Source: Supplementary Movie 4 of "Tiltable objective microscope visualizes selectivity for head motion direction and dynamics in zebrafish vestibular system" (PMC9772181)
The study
The authors built a microscope whose objective lens and specimen rotate together, and use it to image calcium in hair cells and vestibular ganglion neurons of 5-day-old zebrafish larvae during static head tilt and vibration.

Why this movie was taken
It records hair cells of the utricle, an otolith organ, during vibration. The larva is immobilised, dissected and imaged from the ventral side in one optical slice. Hair cells express the calcium sensor jGCaMP7f (green) and red tdTomato (probably the myo6b:jGCaMP7f; myo6b:tdTomato line; not stated for this movie). Grey level is the per-pixel change in green/red ratio, ΔR/R0, 0 (black) to 50% (white), also calculated where there are no labelled cells. Baseline is the mean within ±2.5 s of stimulus onset. Two clips run in sequence, pitch axis then roll axis, each an average of 8 trials. The trace above shows stage angle: 2° back-and-forth rotations at 2.2 Hz, from about 5 to 23 s of a 30 s axis. Image rotation is corrected. Recorded at 10 frames/s, played at ×4; no scale bar.

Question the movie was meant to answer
Does the hair-cell calcium signal change during vibration in each axis and, if so, where and when?

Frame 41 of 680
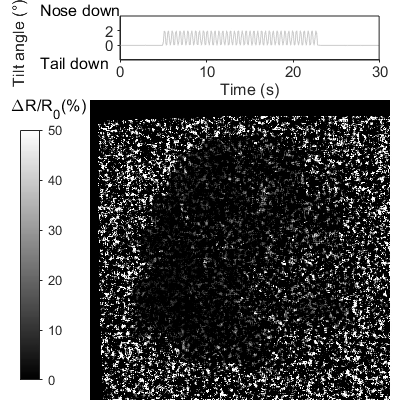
The utricle is a gravity and acceleration sensor: a sheet of hair cells whose apical bundles are coupled to an overlying otolith. When head movement makes the otolith lag or slide, bundles bent toward their kinocilium open transduction channels. In hair cells generally, the cell then depolarises, calcium enters through basal Cav1.3 channels, and ribbon synapses release glutamate onto vestibular ganglion neurons. Bending the other way closes the channels, so cells of opposite polarity should respond to opposite phases of a movement. The experiment asks which cells accumulate calcium during 2° pitch rocking at 2.2 Hz. jGCaMP7f is probably too slow to resolve each cycle fully, so a sustained rise would reflect summed entry over many cycles.

The hair cells now appear to be at rest before vibration, with no progress yet marked on the pitch trace. The broad dark region is probably the labelled macula, where the jGCaMP7f/tdTomato ratio stays near baseline and no cell-shaped rise stands out. The bright speckle around it is ratio noise where there is little label, not activity. Dark does not mean calcium-free: drops below baseline also show as black, and the baseline includes the first 2.5 s of vibration, so resting cells that later respond early could sit below zero here.

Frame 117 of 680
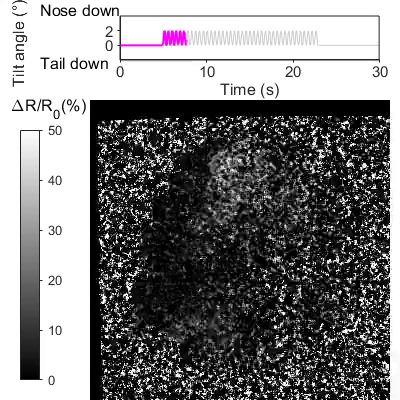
Hair cells in one part of the utricle are now accumulating calcium as pitch rocking begins. The macula stays near baseline through the still period and the first deflection. A faint rise shows by about 6.4 s, and by about 7.7 s, some six cycles in, cells in a broad patch at one end average roughly 14-17% ΔR/R0. A weaker rise, to about 10%, is starting at the opposite end, while much of the macula between them, especially along one margin, remains dark. The paper's static-tilt movie of the same slice gives the axes: the cells of the patch's end respond mostly to nose-down tilt and those of the dark margin to medial-down tilt. In the published polarity map (PMC9420129) these are the rostral and lateral parts of the macula.

This slow build-up fits summed entry: opening a bundle's channels probably admits more calcium than closing them removes, so each cycle adds to the last. A movement artefact would more likely appear at once with the rocking. The stage swings between 0 and 2° nose-down, but one of the best responders is a cell that static tilt excites tail-down, against the mean tilt, so rocking itself is the likelier drive there. The baseline includes early rocking, so the rise is probably underestimated.

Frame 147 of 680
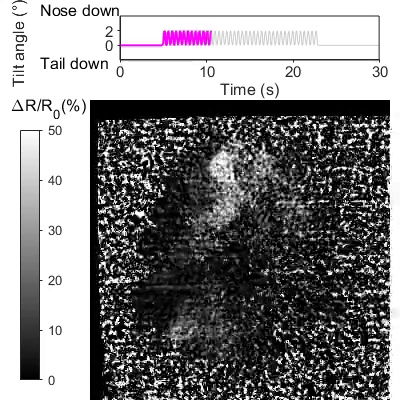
The same hair cells keep loading calcium as pitch rocking continues, so entry still outpaces buffering and extrusion after about 12 cycles. Between 7.7 and 10.6 s the brightest cell of the rostral patch climbs from about 17% to 36% ΔR/R0, a second cell beside it reaches about 30%, and flanking cells about 23%. Together they form a curved band. The tentative rise at the caudal end is now convincing, at about 17%. Much of the macula between them stays near or below baseline, so the response strengthens within particular cells rather than spreading across the sheet.

This argues for local differences in sensitivity. At 5 days the zebrafish striola occupies roughly the lateral half of the utricle (PMC13196668), and in other vertebrates striolar bundles are only loosely attached to the overlying membrane and favour rapid motion. Part of the band may therefore be striolar, although no marker shows it here. The brightest cell prefers tail-down static tilt and the second prefers nose-down, so cells of opposite preference load together. That fits rocking, which pushes each bundle in its excitatory direction once per cycle, better than a steady nose-down tilt. The thin horizontal streaks are image noise, not cells.

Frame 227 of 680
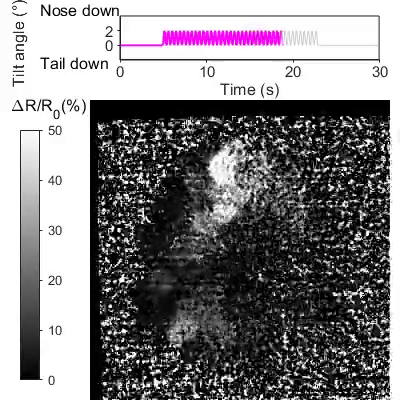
The responding hair cells now hold a high calcium load, with entry probably coming into balance with buffering and extrusion by membrane pumps. By about 15-16 s the brightest rostral cell averages about 44% ΔR/R0, with parts of it at the 50% ceiling, and the second cell of the curved band about 38-39%. Its other cells stay lower, at roughly 20-30% or less. From then to 18.7 s, about 30 cycles in, the main patch changes little. Clipping could hide a further rise in the brightest cell, but the unclipped cell at the caudal end also settles, at about 22-24%.

The lack of obvious decline supports weak adaptation: each reversal probably re-excites the bundles, and hair-cell Cav1.3 channels are known to inactivate slowly. Slow sensor kinetics may smooth the plateau. A faint rise extends from the band toward the middle, yet prolonged rocking does not recruit the whole macula. The lateral margin stays dark, and much of the medial half gains only a few percent. These cells are not dead or unlabelled, because in the static-tilt movie many medial cells rise by 100-200% with 90° nose-down tilt. They are probably less sensitive to small, fast movements, or have excitation and inhibition that average out.

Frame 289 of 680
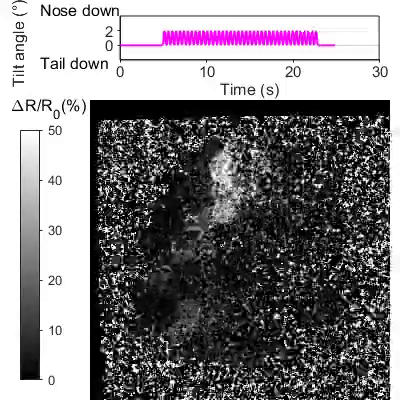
The hair cells are now clearing calcium because the rocking has stopped and extra entry through their channels has probably ended. They hold the plateau until about 22.8 s, nearly 40 cycles in, which strengthens the case for weak adaptation. Within a second of rest the cells flanking the main patch and the caudal end are already fading. By 24.8 s the caudal cell has fallen by about two fifths, to about 14% ΔR/R0, the flanking cells to about 16%, and the brightest cell has left the ceiling for about 34%.

This prompt but incomplete fall ties the signal to the stimulus rather than to slow drift. The residue probably reflects buffered calcium still being pumped out, by PMCA in hair cells generally, plus some sensor lag. The main patch seems to recover more slowly, but clipping hides its true peak, so clearance rates may not differ. Mean tilt also returned to 0°, so this decline alone cannot separate tilt from vibration. The tail-down preference of the brightest cell makes tilt an unlikely source of its load.

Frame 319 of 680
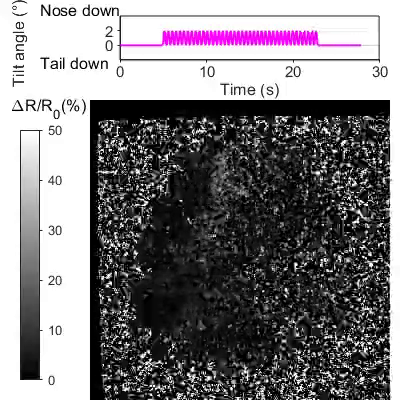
The hair cells have now cleared most of their calcium load, with the stage still at 0° and no new drive to their bundles. The brightest cell of the main patch falls smoothly from about 34% ΔR/R0 at 24.8 s to about 22% at 26.3 s and 15% at 27.8 s. The caudal end fades almost into the near-baseline macula.

The brightest cell therefore halves in about 2.4 s, against about 1.5-1.8 s for the flanking and caudal cells. It was no longer clipped over this interval, so heavier loading alone does not explain why it stays bright longest; its buffering or extrusion may really be slower. jGCaMP7f usually decays within about a second after brief activity in neurons, so sensor lag alone probably doesn't explain the tail; release from buffers and continued pumping are likelier.

The dark margin shows no rebound after the rocking, giving no sign that its cells had been held inhibited, although undershoots below baseline would be hidden.

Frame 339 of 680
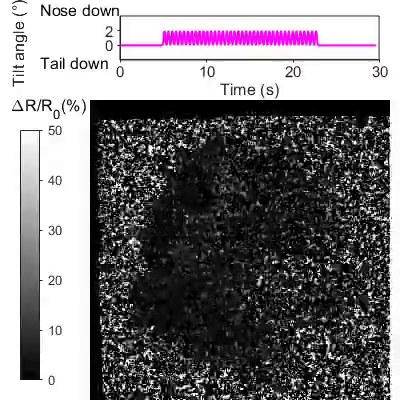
The main patch of hair cells has now almost finished clearing calcium, and most of the macula has returned close to its reference level. Its signal fades from about 10-20% ΔR/R0 at 27.8 s to roughly 5-10% at 29.6 s, nearly 7 s after rocking stopped, while the opposite end can no longer be told from its surroundings.

The patch loses fewer percentage points per second than before, but still roughly halves in about 2 s. That is what one would expect if extrusion slows in proportion to the remaining load, with pumps working below saturation, although noise limits the comparison at these low values.

This reversal argues against bleaching or lasting damage as the source of the signal. Full recovery is not proven, because the baseline includes early rocking and any remaining fall below it would show as black. No late rebound appears along the dark margin.

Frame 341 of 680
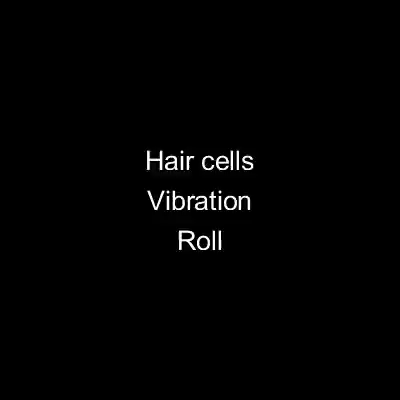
The pitch trial has ended, and the hair cells are not visible here: this is a title card announcing roll vibration, so the sudden darkness is not a final loss of calcium. The last pitch image, at 29.6 s, still held a faint residue in the main patch, leaving complete recovery unproven.

Roll changes the direction of the drive. Pitch shears the otolith mainly along the nose-tail axis, whereas roll should shear it mainly from side to side. A hair cell responds best along its own bundle axis, and in the zebrafish utricle those axes fan out across the macula. If polarity sets the pitch pattern, roll should recruit different regions, perhaps including the dark margin. If bundle mechanics or otolith coupling matters more, the same patch and band should respond again. Any comparison assumes that the same slice is shown, and a new baseline will probably be used.

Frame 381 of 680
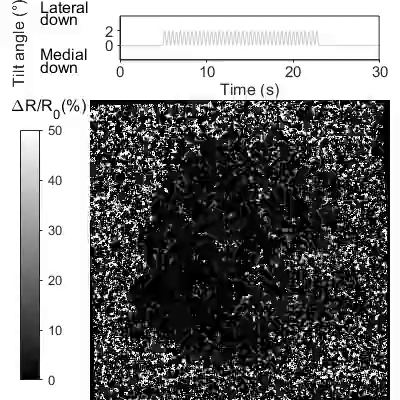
The hair cells appear to be at rest again before roll rocking, with no progress yet marked on the trace. The macula, the broad dark area, lies near or below its reference level, and no patch or band of cells stands out. The bright specks inside it are probably ratio noise where label is sparse, such as between cells. The lack of any pitch residue doesn't prove full recovery, because the roll trials probably have their own baseline, and the interval between trials isn't given.

The stage will swing between 0° and 2° lateral-down, so this drive also carries a small mean tilt. In vertebrate utricles, bundles on either side of a polarity-reversal line face each other, and most medial cells point laterally. A mean-tilt response should therefore favour those medial cells. Vibration could load both polarities, because each bundle is pushed in its excitatory direction once per cycle.

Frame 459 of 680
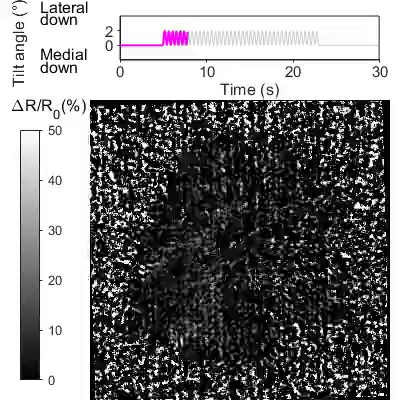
Some hair cells are probably starting to accumulate calcium under roll rocking, but the response is weak and diffuse so far. The macula stays near baseline through the still period, the first deflection at about 5 s and the next three cycles or so. By about 7.9 s, some six cycles in, a broad zone over the lateral side and part of the centre has lifted from a resting level of about 3-5% to roughly 7-10% ΔR/R0, while the rest remains mostly darker.

The delay again fits calcium entry summed over cycles rather than an immediate movement artefact. The rise is fainter and less focused than the pitch response, which had reached 14-17% at a similar time, perhaps because roll drives fewer of these bundles along their sensitive axes or shears the otolith less. The baseline includes early rocking in both trials, so it probably doesn't explain the difference.

Fine streaks through the macula are likely noise or residual motion; only the broad lift suggests activity, and continued growth would confirm it.

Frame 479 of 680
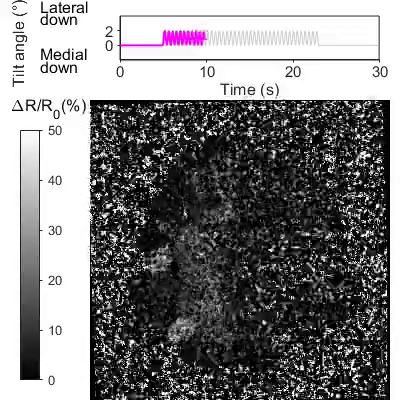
Hair cells along the lateral side of the utricle are now clearly accumulating calcium under roll rocking, so the tentative rise was a real response. Between 7.9 and about 9.9 s, some 11 cycles in, the diffuse zone climbs steadily and resolves into a band running lengthwise through the macula, at about 12-14% ΔR/R0. Two compact bright spots near the lateral margin emerge from it, at about 15% and 19%. Each fills the outline of one cell in the static-tilt movie of the same slice, so these are single hair cells. Cells between them stay near or below baseline, and much of the medial side remains dark.

Such sharp contrasts between neighbours suggest that bundle sensitivity or otolith coupling varies cell by cell, since a uniform drive would load the sheet more evenly. Static tilt excites one marginal cell strongly when the medial side goes down and hardly when the lateral side does, whereas the other prefers lateral-down. They probably lie on opposite sides of the polarity-reversal line, which in larval zebrafish runs near the lateral edge (PMC9420129). Rocking loads both, as expected if each bundle is pushed in its excitatory direction once per cycle, while a lateral-down mean tilt should load only the second. Loading still looks weaker than in pitch at a similar time, and no plateau has appeared.

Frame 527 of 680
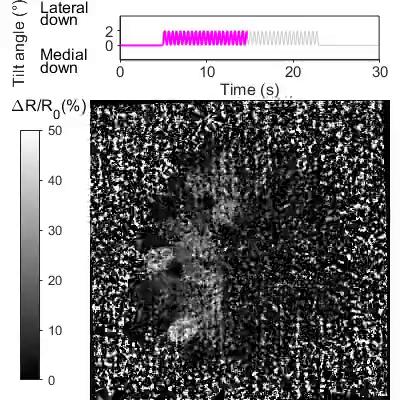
The responding hair cells load more calcium under continued roll rocking, but the gain is slowing as buffering and extrusion probably begin to catch up with entry. Between 9.9 and about 13 s, the two marginal cells climb from 15-19% to about 20% and 26% ΔR/R0, the lengthwise band reaches about 19%, and a third compact cell stands out at the rostral part of the band, also at about 19%. From 13 to 14.7 s, some 21 cycles in, each gains another 2-3 points, at a lower rate than before, so no true plateau has been reached. Nearly all of this signal lies below the 50% ceiling, so clipping doesn't explain the slowing.

The small dark spot beside one bright cell and most of the medial side are still not recruited, so longer rocking strengthens the same cells rather than spreading the response. Pitch mainly loaded the two ends, whereas roll loads a lengthwise band. The same slice is shown in both, which favours directional tuning combined with local sensitivity. The axes do overlap: the third cell was the second brightest in pitch, and the caudal marginal cell also responded there. In the static-tilt movie the third cell answers to both nose-down and lateral-down tilt, and the caudal cell to both tail-down and lateral-down, so their bundle axes are probably oblique.

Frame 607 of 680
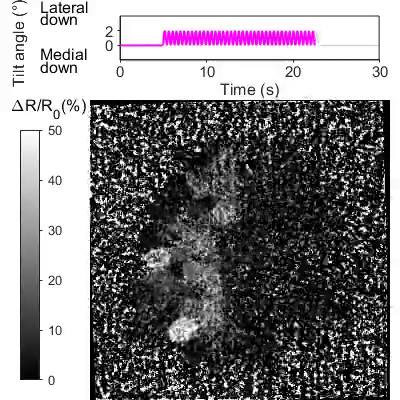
The responding hair cells reach their plateau and hold it almost to the end of roll rocking, so entry roughly matches buffering and extrusion after nearly 40 cycles. From 14.7 s until about 16-18 s the three compact cells still gain a few points. Then they change little, at about 25-28% ΔR/R0 for one marginal cell and the rostral cell and about 34-37% for the caudal marginal cell. The lengthwise band settles near 22-23%.

A steady band well below clipping supports weak adaptation more firmly than the pitch core did. Repeated reversals probably keep re-exciting the bundles. A sustained response to the lateral-down mean tilt is unlikely to look like this: the marginal cell that prefers medial-down static tilt holds its load, while many medial cells that prefer lateral-down stay dark.

The response still doesn't spread to the medial side. Its fine speckle shows weaker label, but the static-tilt movie shows strongly responding hair cells there in the same slice. The near-silence therefore probably means that these cells respond little to small, fast roll movements.

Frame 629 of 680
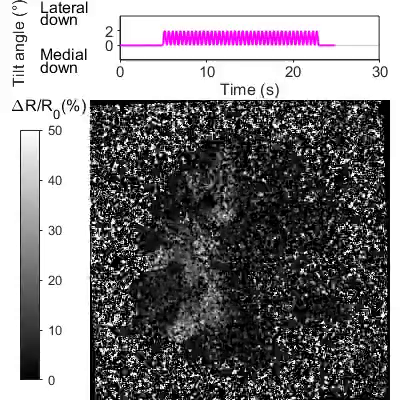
The hair cells are now clearing their calcium load because roll rocking has stopped, so the extra entry through their channels has probably ended. They hold the plateau until the stage settles at 0° near 23 s, and within about a second the fall is clear. By 24.8 s the caudal marginal cell has fallen from about 36% to 21% ΔR/R0 and the other marginal cell from about 28% to 19%. The rostral compact cell and the band have lost less, falling from about 25% and 22% to 18-19%. The response is therefore evening out.

The gradual decline, with no step when motion ends, again argues against a movement artefact. The marginal cells may clear calcium faster, perhaps with more pumps or less buffering, though noise limits the comparison. The dark spots show no rebound, but drops below baseline stay hidden. Lateral-down mean tilt ended too, so this fall alone doesn't identify the drive; the tuning of the responding cells does that better.

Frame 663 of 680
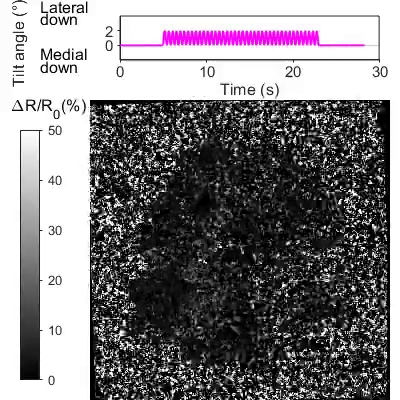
The hair cells have now cleared almost all the calcium loaded during roll rocking, with the stage still at 0°. At about 26.3 s one marginal cell is down to about 10% ΔR/R0, while the caudal marginal cell still holds about 16%, the lengthwise band about 13-14% and the rostral compact cell about 12%. By 28.2 s, some 5 s after rocking stopped, all have converged on about 8-10%, only some 4-6 points above their resting level.

The marginal cells halve in about 2 s and the band in roughly 3 s, in the same range as the pitch patch, so broadly similar buffering and pumping probably clear both loads. In pitch the most heavily loaded cell was among the slow ones, but here the most heavily loaded marginal cell clears faster than the band. Load alone therefore doesn't set the rate, and local differences in extrusion or buffering become likelier, though noise limits this.

The reversal ties the roll signal to the stimulus. The dark regions still show no visible rebound.

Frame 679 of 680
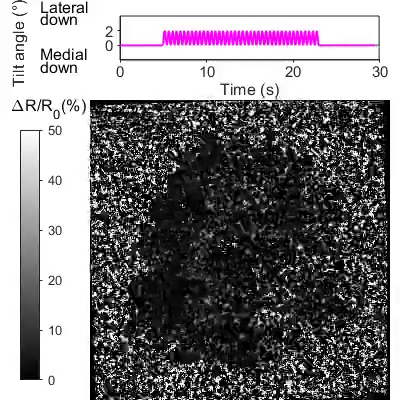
The hair cells have now returned close to their reference calcium level, so the roll load is essentially cleared. The faint residue, about 8-10% ΔR/R0 at 28.2 s, falls to about 7-9% near 29.4 s, nearly 7 s after rocking stopped. This is a few points above the resting level and hard to tell from noise in a single image. This slow tail fits extrusion that weakens as the load shrinks, as after pitch. Exact recovery remains unproven, because the baseline includes early rocking and undershoots show as black. No rebound appears.

Across both trials, calcium builds over several cycles, holds while rocking lasts and reverses within seconds. Pitch loads mainly cells at the rostral and caudal ends, roll mainly a lengthwise band and single marginal cells, all in the same slice. Directional tuning combined with local differences in bundle sensitivity or otolith coupling probably explains this. The mean tilt is an unlikely cause, because some of the best responders prefer static tilt in the opposite direction and many strongly tilt-sensitive medial cells barely respond. Holding the stage at a steady 1° tilt would confirm it.

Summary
The utricle turns otolith motion into hair-cell signals. Shear bends bundles, transduction channels open, and in hair cells generally Cav1.3 channels then admit calcium that drives glutamate release onto vestibular ganglion neurons. The jGCaMP7f/tdTomato ratio reports the resulting load, probably summed over many cycles.

Before pitch rocking, hair cells stayed near reference. From about 6.4 s, cells at the rostral end of the macula loaded calcium, the brightest averaging about 45% ΔR/R0 with parts at the 50% ceiling. A cell at the caudal end settled at about 24%. Both held until rocking stopped near 23 s, then cleared to a faint residue by 29.6 s.

Roll rocking loaded a lengthwise band to about 22-23% and three single cells to about 25-37%. The rise was weakly visible by about 7.9 s, levelled near 16-18 s, and had almost vanished by 29.7 s.

Entry probably balanced buffering and extrusion during each plateau. Continued rocking mostly strengthened responses in the same cells, chiefly in the lateral half and the rostral end. The striola occupies roughly the lateral half at this age (PMC13196668), but no marker identifies it here.

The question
Yes: hair-cell calcium rises regionally in both axes, builds over seconds, lasts while rocking continues and reverses afterwards. Rest (frames 41, 381), pitch loading and plateau (117-227), pitch recovery (289-339), roll loading and plateau (459-607) and roll recovery (629-679) show this.

The movie answers when and roughly where clearly, but alone it answers the whole question only partly. It shows few cell outlines and no anatomical axes, covers one slice, and hides decreases. The baseline includes early rocking, so onset and amplitude are approximate. Both stimuli carry a mean tilt of about 1°. The static-tilt movie (Supplementary Movie 3), which shows the same slice, supplies axes and outlines and makes mean tilt an unlikely cause: the brightest pitch cell prefers tail-down tilt and one of the brightest roll cells prefers medial-down, both against the mean tilt. A steady 1° tilt was not shown.

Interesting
1. Two single cells respond in both axes: the rostral compact cell (about 40% in pitch, 25% in roll) and the caudal marginal cell (about 24% and 34%) (frames 227, 607). In the static-tilt movie the first answers to nose-down and lateral-down tilt, the second to tail-down and lateral-down, so oblique bundle axes are likely. Confidence is high for the overlap and moderate for the cause. Phalloidin staining of the same bundles would test it.

2. During roll, a labelled dark spot lies directly beside a bright marginal cell (frame 527), and it does not respond to static tilt in any of the four directions either. It may be an insensitive or immature hair cell, or part of a cell. Confidence is high for the contrast, low for its cause. A signed ratio scale during vibration and age or polarity markers would help.

3. Sensitivity to tilt does not predict sensitivity to vibration. Many medial cells rise by 100-200% with 90° tilt, yet gain only a few percent in pitch rocking and almost nothing in roll. Bundle mechanics, looser otolith coupling or faster adaptation may separate the two groups. Confidence is moderate to high for the difference in this one utricle, low for the mechanism. Vibration at several frequencies combined with striolar markers would test it.

